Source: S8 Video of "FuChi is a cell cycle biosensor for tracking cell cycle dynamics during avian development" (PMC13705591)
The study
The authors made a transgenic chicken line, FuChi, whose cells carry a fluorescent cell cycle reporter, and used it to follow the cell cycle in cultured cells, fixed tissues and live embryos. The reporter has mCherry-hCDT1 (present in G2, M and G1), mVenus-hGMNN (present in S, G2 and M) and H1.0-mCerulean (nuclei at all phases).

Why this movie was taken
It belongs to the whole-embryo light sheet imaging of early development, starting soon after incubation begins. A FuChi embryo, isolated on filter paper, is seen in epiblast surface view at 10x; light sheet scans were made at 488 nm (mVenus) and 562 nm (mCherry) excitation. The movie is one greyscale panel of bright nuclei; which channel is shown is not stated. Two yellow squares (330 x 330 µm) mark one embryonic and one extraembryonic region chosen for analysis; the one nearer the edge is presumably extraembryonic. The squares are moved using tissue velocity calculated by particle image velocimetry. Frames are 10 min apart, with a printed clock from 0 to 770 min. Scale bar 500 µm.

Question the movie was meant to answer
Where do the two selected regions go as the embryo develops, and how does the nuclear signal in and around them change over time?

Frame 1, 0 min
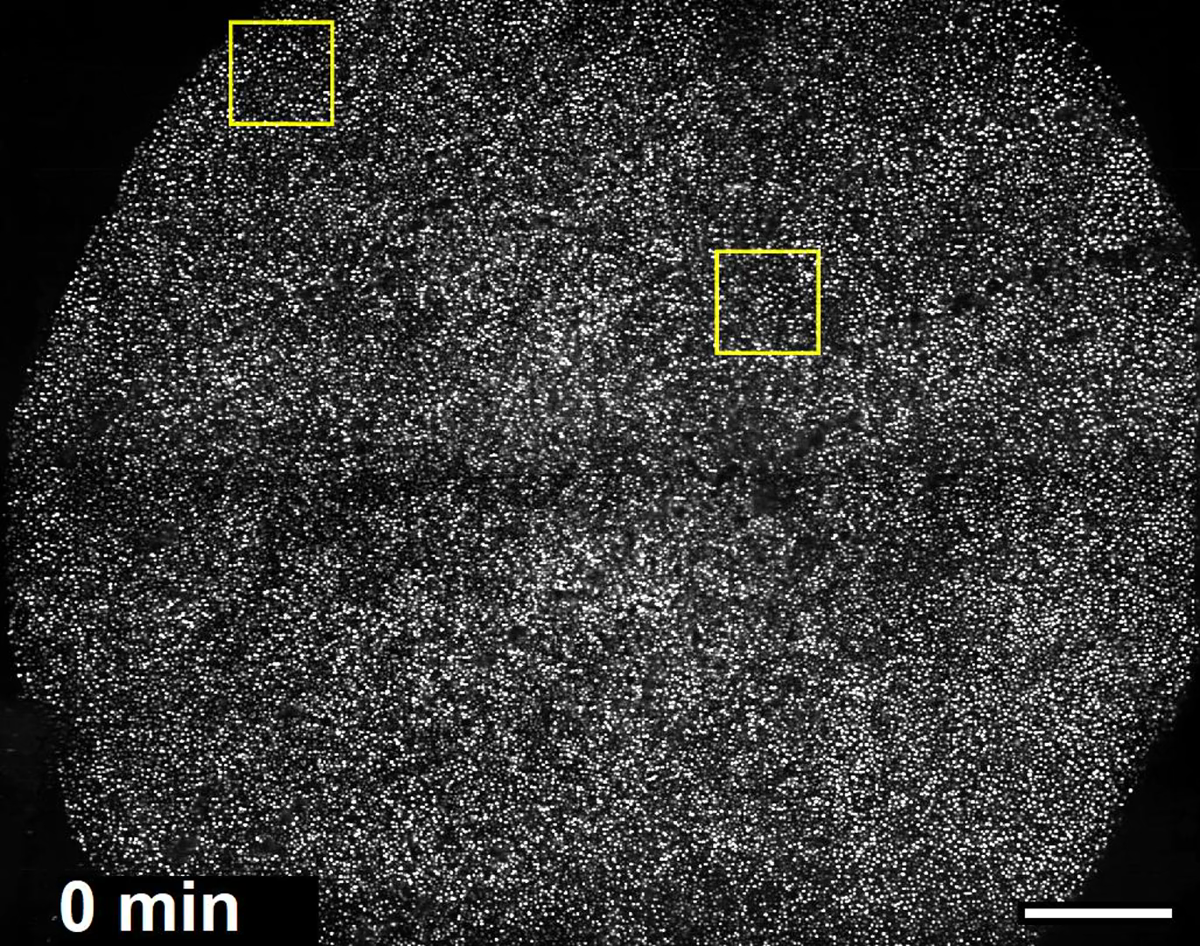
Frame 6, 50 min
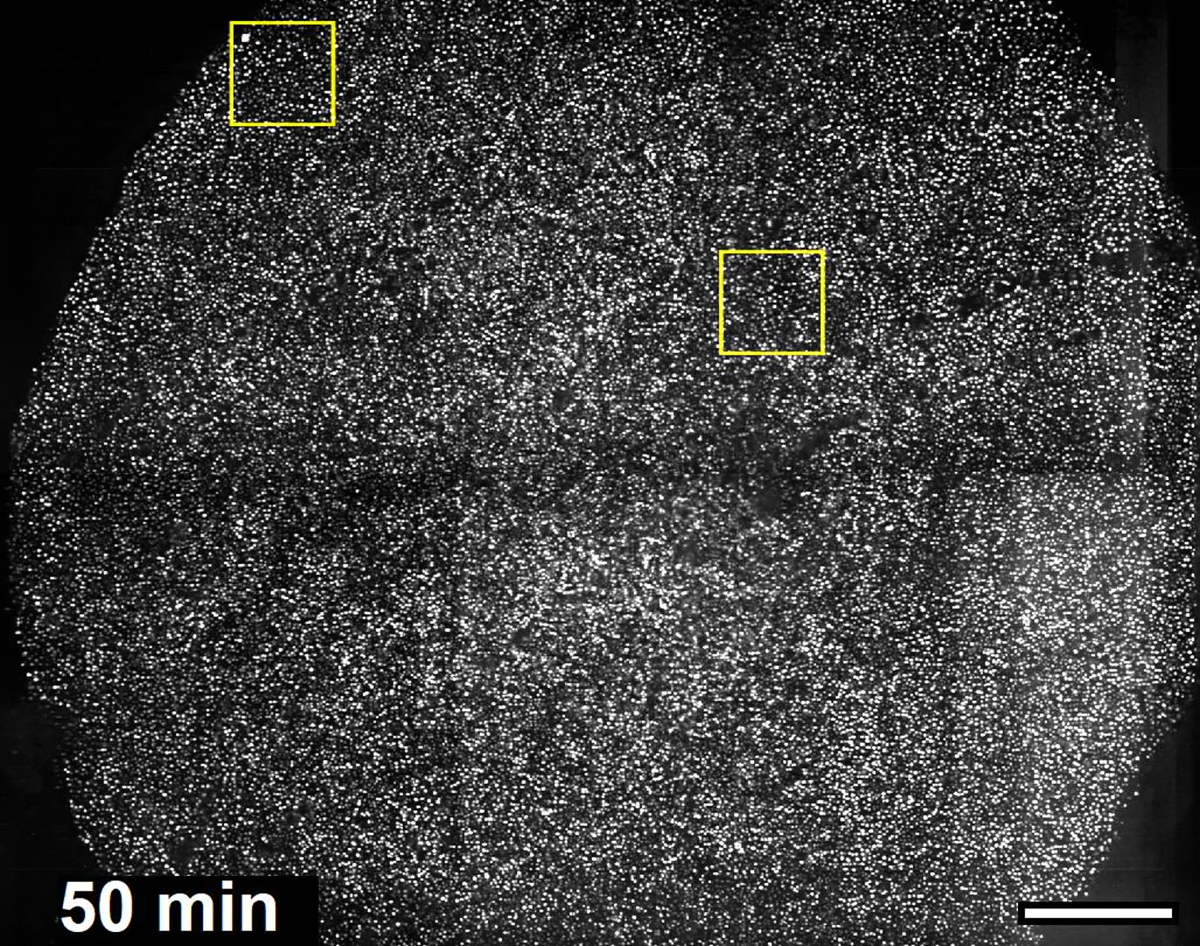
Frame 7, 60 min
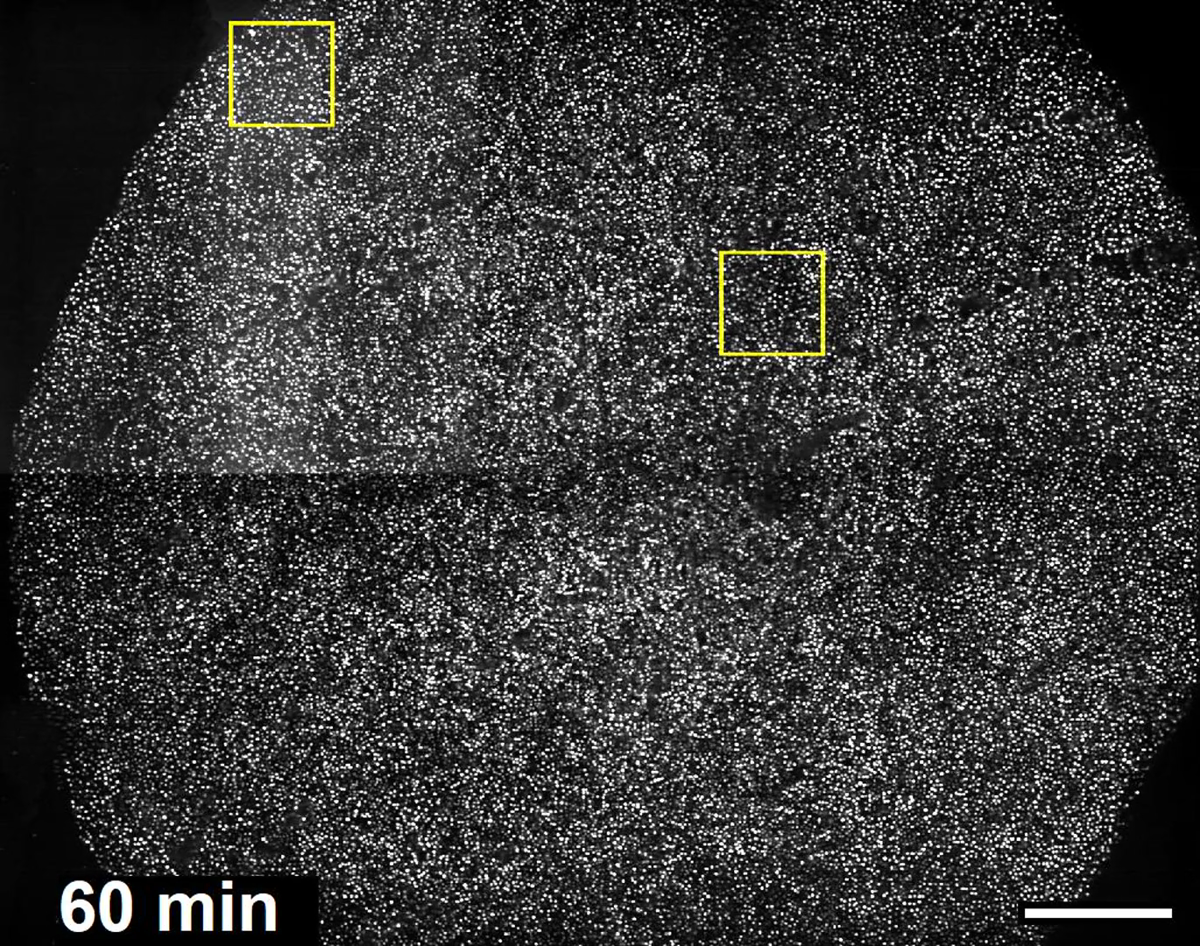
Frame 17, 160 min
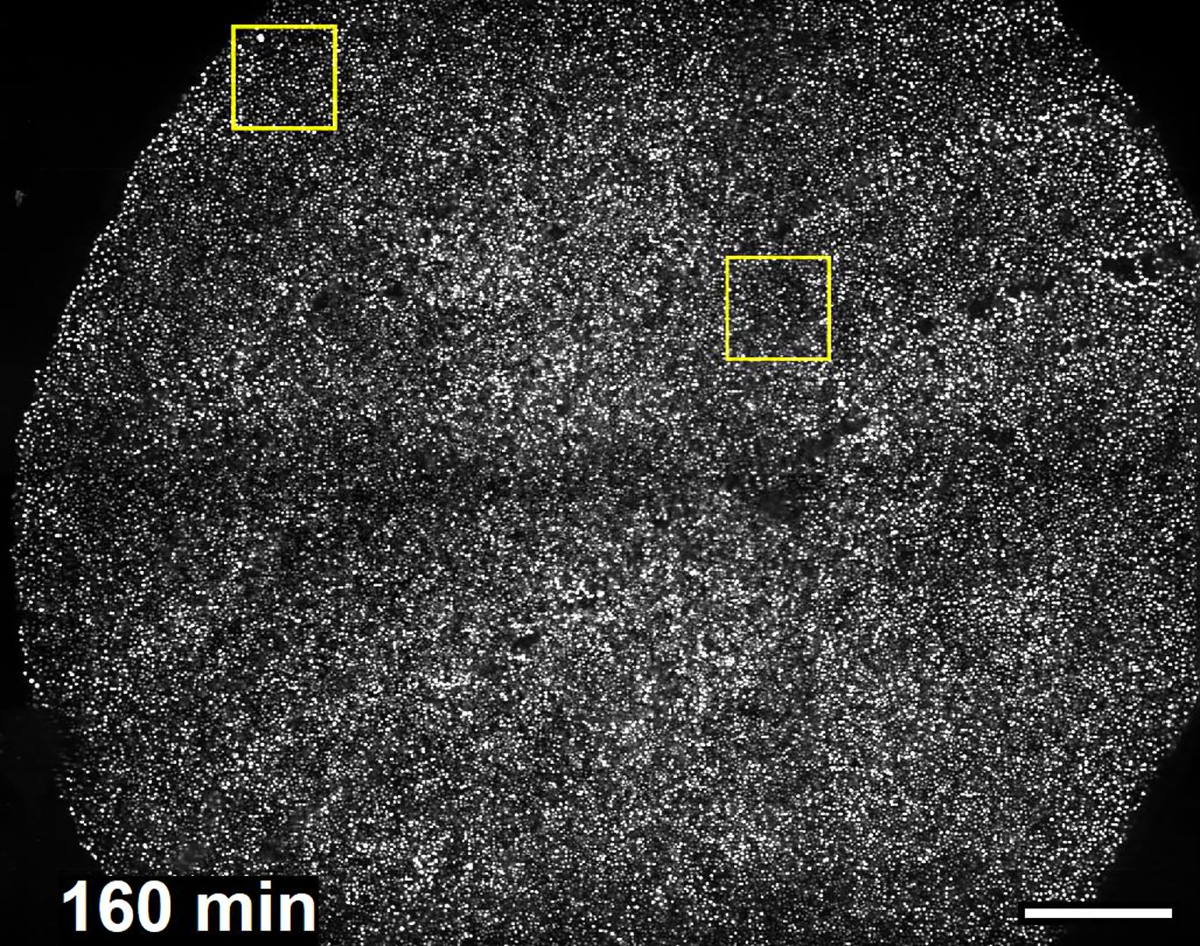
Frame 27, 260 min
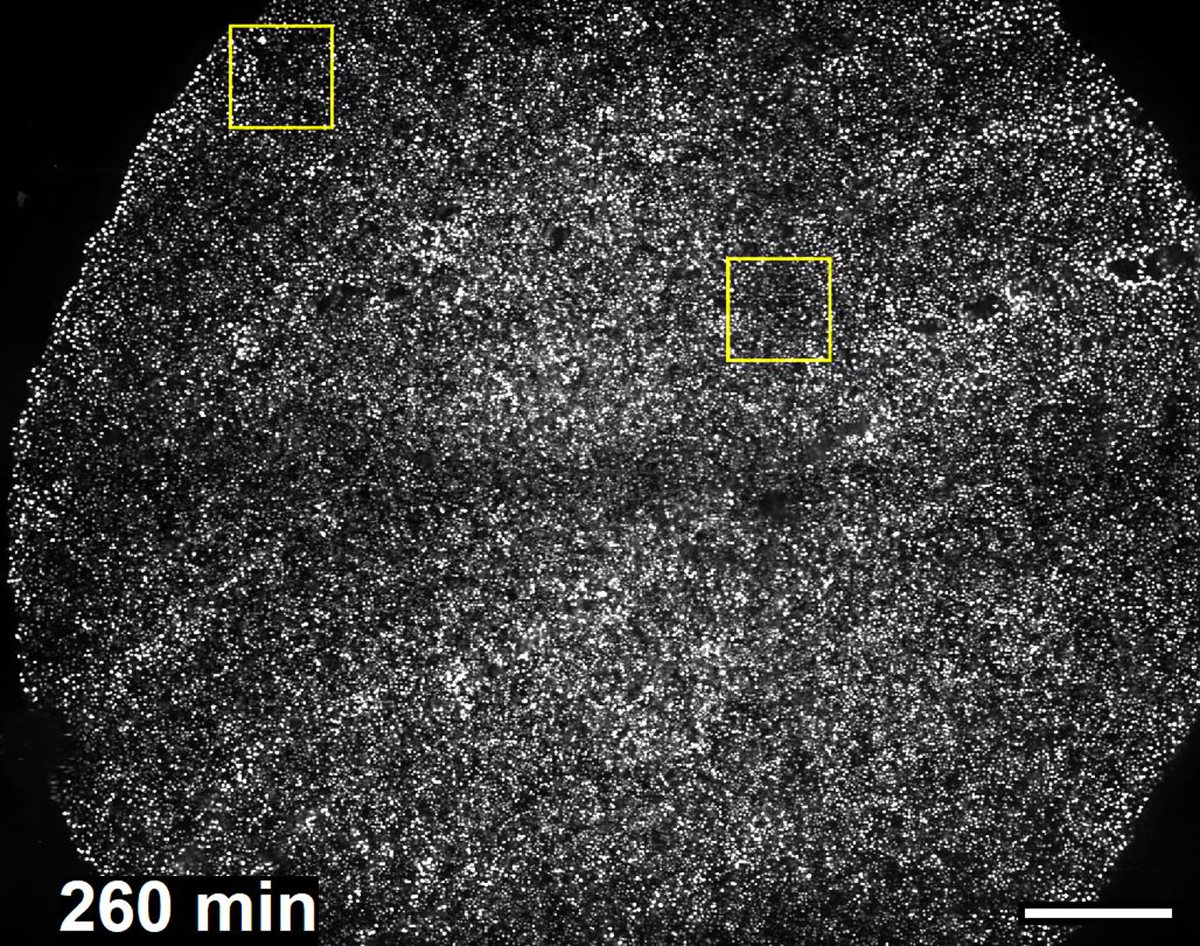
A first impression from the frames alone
A chain of nucleus-poor gaps becomes a row of separate bright cell clusters at intervals of roughly 100-250 µm. The frames show several dark gaps on one roughly radial line from the first frame. Bright nuclei ring the gaps by about 130-260 min. The gaps narrow by 360-460 min, and by 590 min a row of about five or six compact clusters lies along the same line, the largest beside the margin. A uniform seam of healed epithelium would leave a continuous band, so a series of discrete clusters is unexpected. Inference: each small defect may have closed by drawing neighbours inward, leaving piled-up, extruding or phase-matched cells. A dissection crease, or deeper cell islands seen through the sheet, could give the same row. The notes describe closure at the margin gap and clusters at several others, but not the linear, one-cluster-per-gap arrangement.

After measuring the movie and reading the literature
Row of small gaps becomes bright clusters
In one cultured chick embryo, a line of small dark gaps near the edge was followed over about ten hours by a line of bright cell clusters, but only one of six sites measured shows a gap clearly closing into a cluster, and similar clusters appeared elsewhere without gaps.

Two of the tests this idea needs, depth with molecular staining and deliberate wounds, cannot be run on this movie. Nucleus tracing succeeded weakly at one of six sites.

A freshly laid chick embryo is a thin disc whose edge crawls outward and keeps the sheet stretched. Tears in it should widen or heal. Here a line of dark, nucleus-poor spots lies between the embryonic square and the nearest margin at the start, and a line of bright clusters lies there ten hours later.

The before-and-after row is real, though less tidy than described. Five clusters, chosen by eye, sit within 6.6 µm rms of a line at 127-264 µm spacing. I carried these and one off-line cluster back with tissue flow, checked against the authors' own squares. Five of six land on unusually dark tissue at frame 1, but three of six at frame 14 as well. The line is weakly darker than its neighbours at first and strongly brighter later.

Closure is clear at one site. Beside the margin a 4700 µm2 gap ringed by nuclei fills over about 340-490 min and brightens about threefold relative to its surroundings; traced nuclei contract just beyond the control range in three of four windows. At the others, convergence is inconsistent or untestable; two sites spread in one window, one gap reopened, and one hole persists beside its cluster. Control spots also show transient dark patches. "One cluster per closed gap" is not supported.

Where measured, clusters are bright mainly because nuclei are brighter; counted density stays near that of neighbours, though saturation and merging could hide piling-up. The outer edge brightens over the same hours. That gap-border cells turn into edge cells is my inference, prompted by reports that edge cells re-form after removal and carry contractile cables.

Strong counter-evidence: 123 interior clusters exist at 490 min. Off the row, 8 of 109 trace to dark spots at frame 14, which is chance; 25 of 109 do at frame 1, above chance. Gaps are not needed for a cluster. Other streaks of similar orientation suggest creasing. S7 has no starting gaps and no such row, so it does not test the idea.

The source text seen does not mention the row; main Fig 7 was not available. I judge it plausible ordinary healing at one site, with the row as a whole undecided.

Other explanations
1) General cluster formation in outer tissue, with gaps incidental or merely fixing position (35%). FOR: 123 interior clusters at frame 50; off the row only 8/109 (frame 50) and 4/47 (frame 66) trace to lowest-decile spots at frame 14, about chance. AGAINST: traced to frame 1 the figures are 25/109 and 9/47, above the expected 10%; A is by far the largest and brightest row cluster and follows the clearest gap. 
2) Deeper islands (hypoblast) seen through the sheet, or folds adding layers to the 30-slice projection (20%). FOR: the image is a projection of the top 30 slices; bright deep cells lie beneath the epiblast in S6 Fig sections and S11; some patches look blurred. AGAINST: at A discrete rim nuclei are seen filling the gap. No depth data in this movie. 
3) Cell-cycle phase of rim cells as the cause of brightness; this can hold with either view above and is not separable in one unlabelled channel. FOR: peak brightness rises while counted density does not; S7 edge cells are positive in both colours. 
4) Display, stitch or illumination artefact, or surface debris (5%). The seam is at about y=480-540 and the row at y=250-330; no duplicated frames; clusters move with tissue and nuclei are resolved. Saturation limits brightness values.

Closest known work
Nearest opened: PMC9490332 (keyword passages): the chick blastoderm rim is a distinct tissue with actomyosin cables, gains layers and reattaches after detachment, and is proposed as a wound-healing model. Same: free-edge behaviour. Differs: outer rim, not interior gaps. PMC12137940 (keyword passages): states that ablated edge cells are quickly replaced by new edge cells, and that epiboly forces can rip compromised tissue. Same: exposed border gaining edge character, tearing under tension. Differs: no rows of gaps or clusters. PMC4510701 and PMC4309897 (abstracts only): epithelial gaps close by crawling and contractile cables. 
LEFT AS NEW: only that a closed gap inside the early blastoderm can leave a bright cluster lasting hours, seen clearly once. Searches returned no paper describing this.

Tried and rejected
Field-wide gap-to-cluster test, frame 14 to 66: 5/37 gaps against 4.6% of random points had a cluster above 1.8 within 44 µm; 3/37 against 2.1% above 2.0; 0/37 against 0.4% above 2.3: too few to decide. With a smaller background scale, clusters off the row showed chance association with frame-14 gaps but an excess with frame-1 gaps. A first census was dominated by the outer margin and was redone without it. Nucleus tracing at B-F mostly failed through lost links. S7 cluster counts are unusable in magenta, where the sparse channel gives 158 at frame 1 falling to 17 at frame 81; green gives 3 to 13. Checks returned no output and were rerun.

